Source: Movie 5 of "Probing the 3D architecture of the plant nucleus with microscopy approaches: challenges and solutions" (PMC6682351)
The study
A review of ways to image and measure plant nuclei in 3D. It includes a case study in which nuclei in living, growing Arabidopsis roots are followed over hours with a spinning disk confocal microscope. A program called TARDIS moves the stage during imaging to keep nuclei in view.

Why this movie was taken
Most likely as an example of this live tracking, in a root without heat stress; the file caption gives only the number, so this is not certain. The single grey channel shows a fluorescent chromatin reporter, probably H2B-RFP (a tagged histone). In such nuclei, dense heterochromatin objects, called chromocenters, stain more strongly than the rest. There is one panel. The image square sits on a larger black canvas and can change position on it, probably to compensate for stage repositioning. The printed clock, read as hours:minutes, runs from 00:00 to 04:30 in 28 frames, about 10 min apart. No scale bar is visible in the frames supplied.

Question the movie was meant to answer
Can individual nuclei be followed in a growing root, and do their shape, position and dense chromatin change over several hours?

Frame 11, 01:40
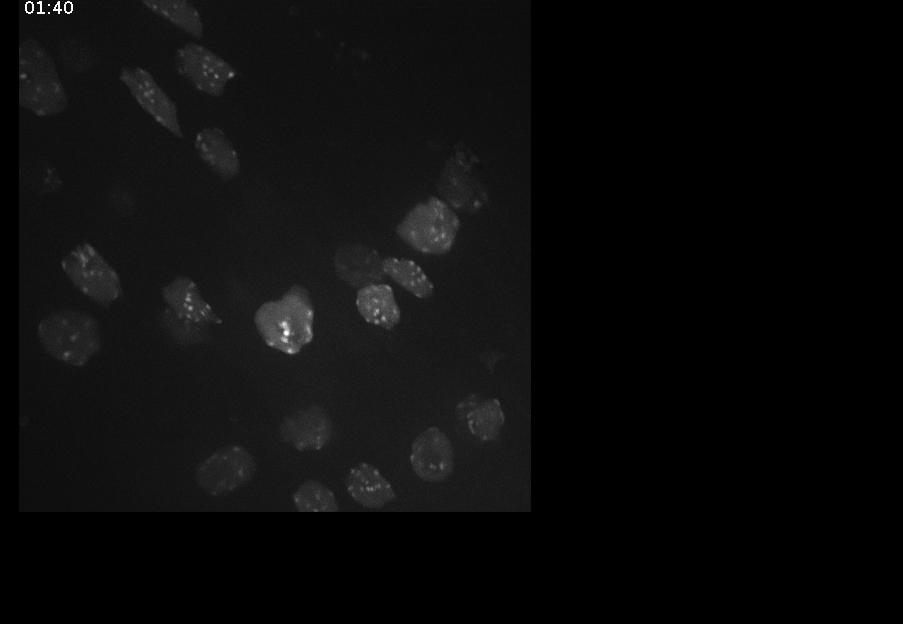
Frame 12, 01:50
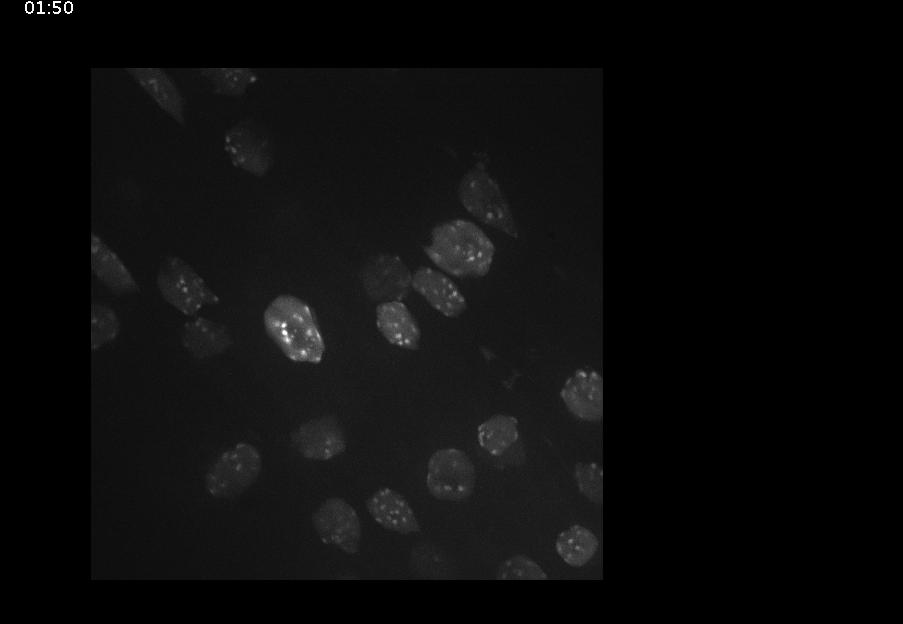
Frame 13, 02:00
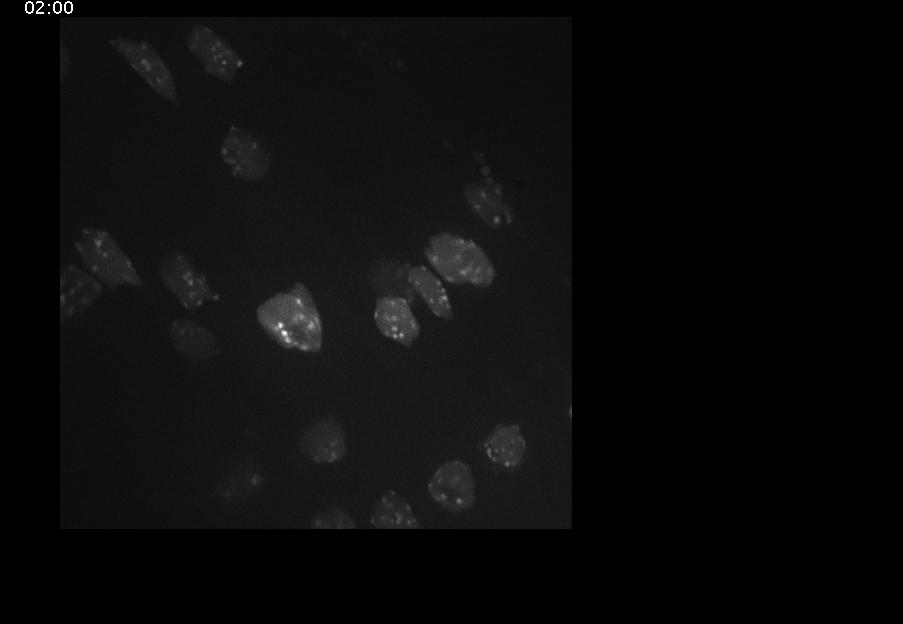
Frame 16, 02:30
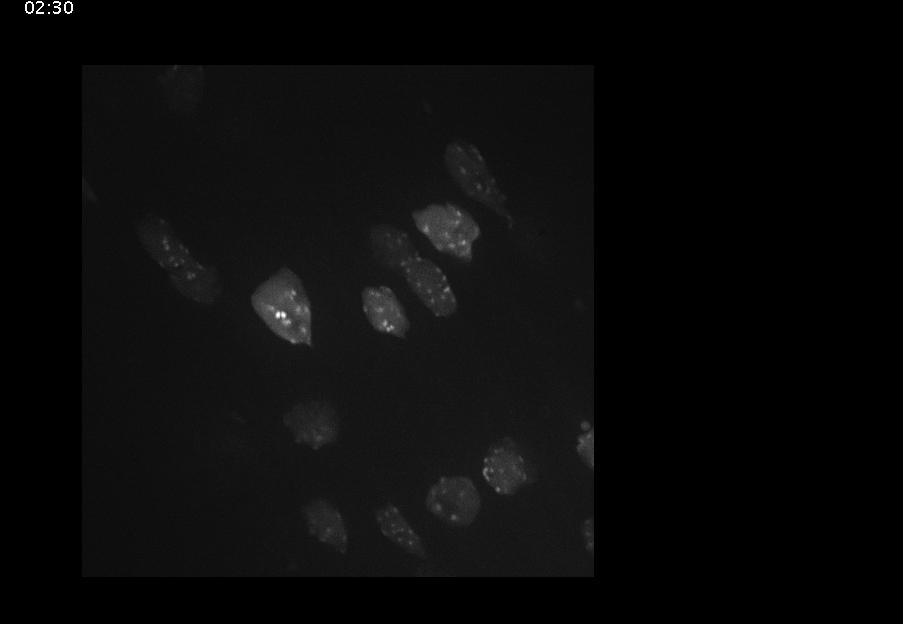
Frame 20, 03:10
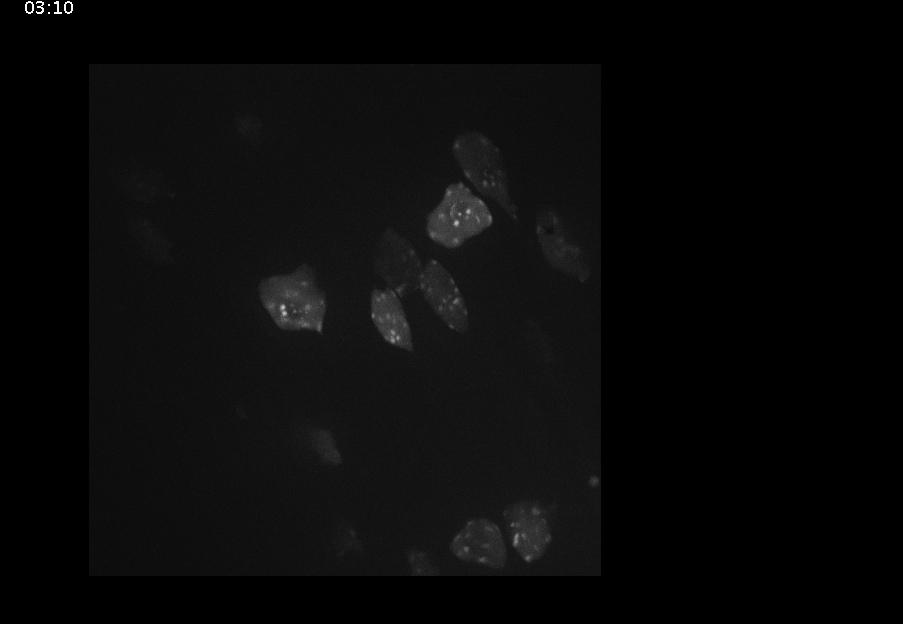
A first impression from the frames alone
Chromocenter groups stay at one nuclear pole for one to two hours while the nucleus elongates. Seen: in the small sharp nucleus a compact group of about three or four chromocenters stays in the half toward the crowded end from about 01:40 to 03:30, while the nucleus goes from nearly round to spindle-shaped. The round lower nucleus keeps a chromocenter pair on its corresponding side from about 01:10 to 02:30. The brightest nucleus's pair also gathers at its lower tip by 03:30, and the left-hand nucleus carries its tail chromocenter at its lower end. Inference: these nuclei do not spin freely, which weakens nuclear rotation as a general explanation of spot rearrangement, and heterochromatin may be polarised along the growth axis. A shared polarity between cells would be unexpected, because sister nuclei inheriting a mitotic orientation should face opposite ways. The sample is small, and one nucleus keeps its spots along a side edge.

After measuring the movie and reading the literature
Dense chromatin spots mostly keep their side
In one growing Arabidopsis root, dense chromatin spots stayed off-centre in a steady direction in 15 of 17 followed nuclei (10 of 17 when the start and end of the record are compared), including 5 of 7 that stretched, but different nuclei have different layouts and there is no solid evidence of one shared direction.

What could not be tested comes first: these are flat projections, so rolling of a nucleus about its long axis is open, and sister cells cannot be identified. What came out against the claim: in 0 of 17 nuclei are the spots more off-centre than random placement would give, so 'polarised' is too strong.

The small nucleus the first reader picked does behave as described, for longer than claimed. Three bright chromocenters lie in its lower half in the first frame, draw together, and are still there, partly merged, at 04:30, while the nucleus changes from nearly round to a spindle. The group did not migrate to the pole during stretching. The round lower nucleus keeps its pair on the lower side for about two hours, with exceptions, but hardly elongates.

More widely, the direction in which spots are off-centre is steadier than chance in 15 of 17 nuclei, but start and end agree in only 10. Seven nuclei elongated clearly; six of these pass the first test and five pass both. In seven nuclei tested for turning, spot patterns 60 minutes apart match within 30 degrees in 83 of 98 pairs, against 22 of 84 for patterns from different nuclei; the left-hand nucleus matches in only 5 of 10. Artificial turns were recovered. Persistence also appears in the heat-stress movie and, with few spots, in the root-tip movie, but not clearly in the mock movie.

The layout differs between nuclei. Two keep groups along a side edge. The brightest rearranges, and its pair reaches the lower tip only late, as the nucleus deforms strongly.

A shared polarity is not established. Thirteen of 17 nuclei lean toward the crowded end, p=0.057, and p=0.155 without the nuclei that prompted the idea. A stronger first result came partly from counting nuclei twice.

The source paper pictures these nuclei in Figure 6a, where the lower group is visible, but plots only volume, number and heterochromatin fraction and writes of chromocenter movement and fusion. The nearest known result is stable chromatin in living Tradescantia nuclei over 140 minutes; sided heterochromatin is reported in fixed Arabidopsis roots.

My reading, an inference, is that chromocenters mostly keep their addresses while the nucleus is reshaped; the cause is untested. It is a live example of an expected behaviour. The deciding test is chromocenter position along the root axis in the deposited 3D stacks, with known sister pairs.

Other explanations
(1) Real heterochromatin polarity along the growth axis shared by cells. For: 13 of 17 nuclei lean to the crowded end on the 65 deg axis, mean offset 0.15 +/- 0.05. Against: direction-randomisation p=0.057, and p=0.155 (11 of 14) without the three nuclei named by the first reader; the axis was chosen among several; offset exceeds random placement in 0 of 17; offsets correlate weakly (r about 0.28) with body-brightness gradients. About 10%.
(2) Inherited post-mitotic asymmetry held for hours, opposed in sisters. Compatible; sisters cannot be identified here, so untested. About 15% as a contributor.
(3) Projection, focus or depth artefact favouring one side. It cannot explain spots followed frame to frame, but could explain the weak common lean; about 20% for that lean.
(4) Elongation pushes spots to the pole. Against, in the one nucleus measured: the group is there in frame 1 and its relative axial position does not rise. About 5%.
(5) Whole-nucleus rotation rearranges spots. Against in plane for most pairs in 6 of 7 nuclei; still open for the brightest and left-hand nuclei and, for all, about the long axis.

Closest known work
NEAREST: PMC4230181 (opened): global interphase chromatin arrangement is relatively stable; in living Tradescantia stamen-hair nuclei chromatin mainly keeps its position for 140 min. Same: long-lasting arrangement. Left as new: Arabidopsis root nuclei followed for up to 4.5 h, with direction kept in 5 of 7 that elongate.
PMC11405483 (opened): fixed Arabidopsis root tips; euchromatin and heterochromatin marks on opposite sides of the nucleus shortly after mitosis, more stable in interphase atrichoblast nuclei. Same: sided heterochromatin in root epidermis. Differs: fixed, no tracking.
PMC2820019 and PMC6811650 (opened): tagged loci in plant nuclei are rather static or show constrained motion (confinement radius 0.17-0.4 um over 10 min). Differs: single loci, short times.
PMC7801681 (opened): Arabidopsis chromocenters are peripheral and more regular than random, with some nuclei locally clustered. Static, no growth axis.
PMC7666280 (search result, not opened): heterochromatin association increases during differentiation in Tradescantia.
PMC6738595 (search result, not opened): nuclear deformation contributes to chromocenter clustering in mouse cells.

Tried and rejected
A strict spot detector found too few spots and usable nuclei later on, and gave no significant offset for the small nucleus (p 0.17-0.61); it was replaced by a more sensitive one. The first population test gave an apparent bias (Rayleigh p=0.015, 21 tracks), but four tracks repeated nuclei already counted; after merging p=0.057, and 0.155 without the nuclei that prompted the claim. The earlier wording 'each nucleus keeps its arrangement' was rejected: a length-matched test gives 15 of 17, and start-to-end agreement 10 of 17. Hand-seeded tracks of the brightest and neighbouring nuclei are unreliable after frame 22-23; B and U jump to other nuclei and were not relied on as continuous tracks. Sister polarity was not testable because divisions were not seen.

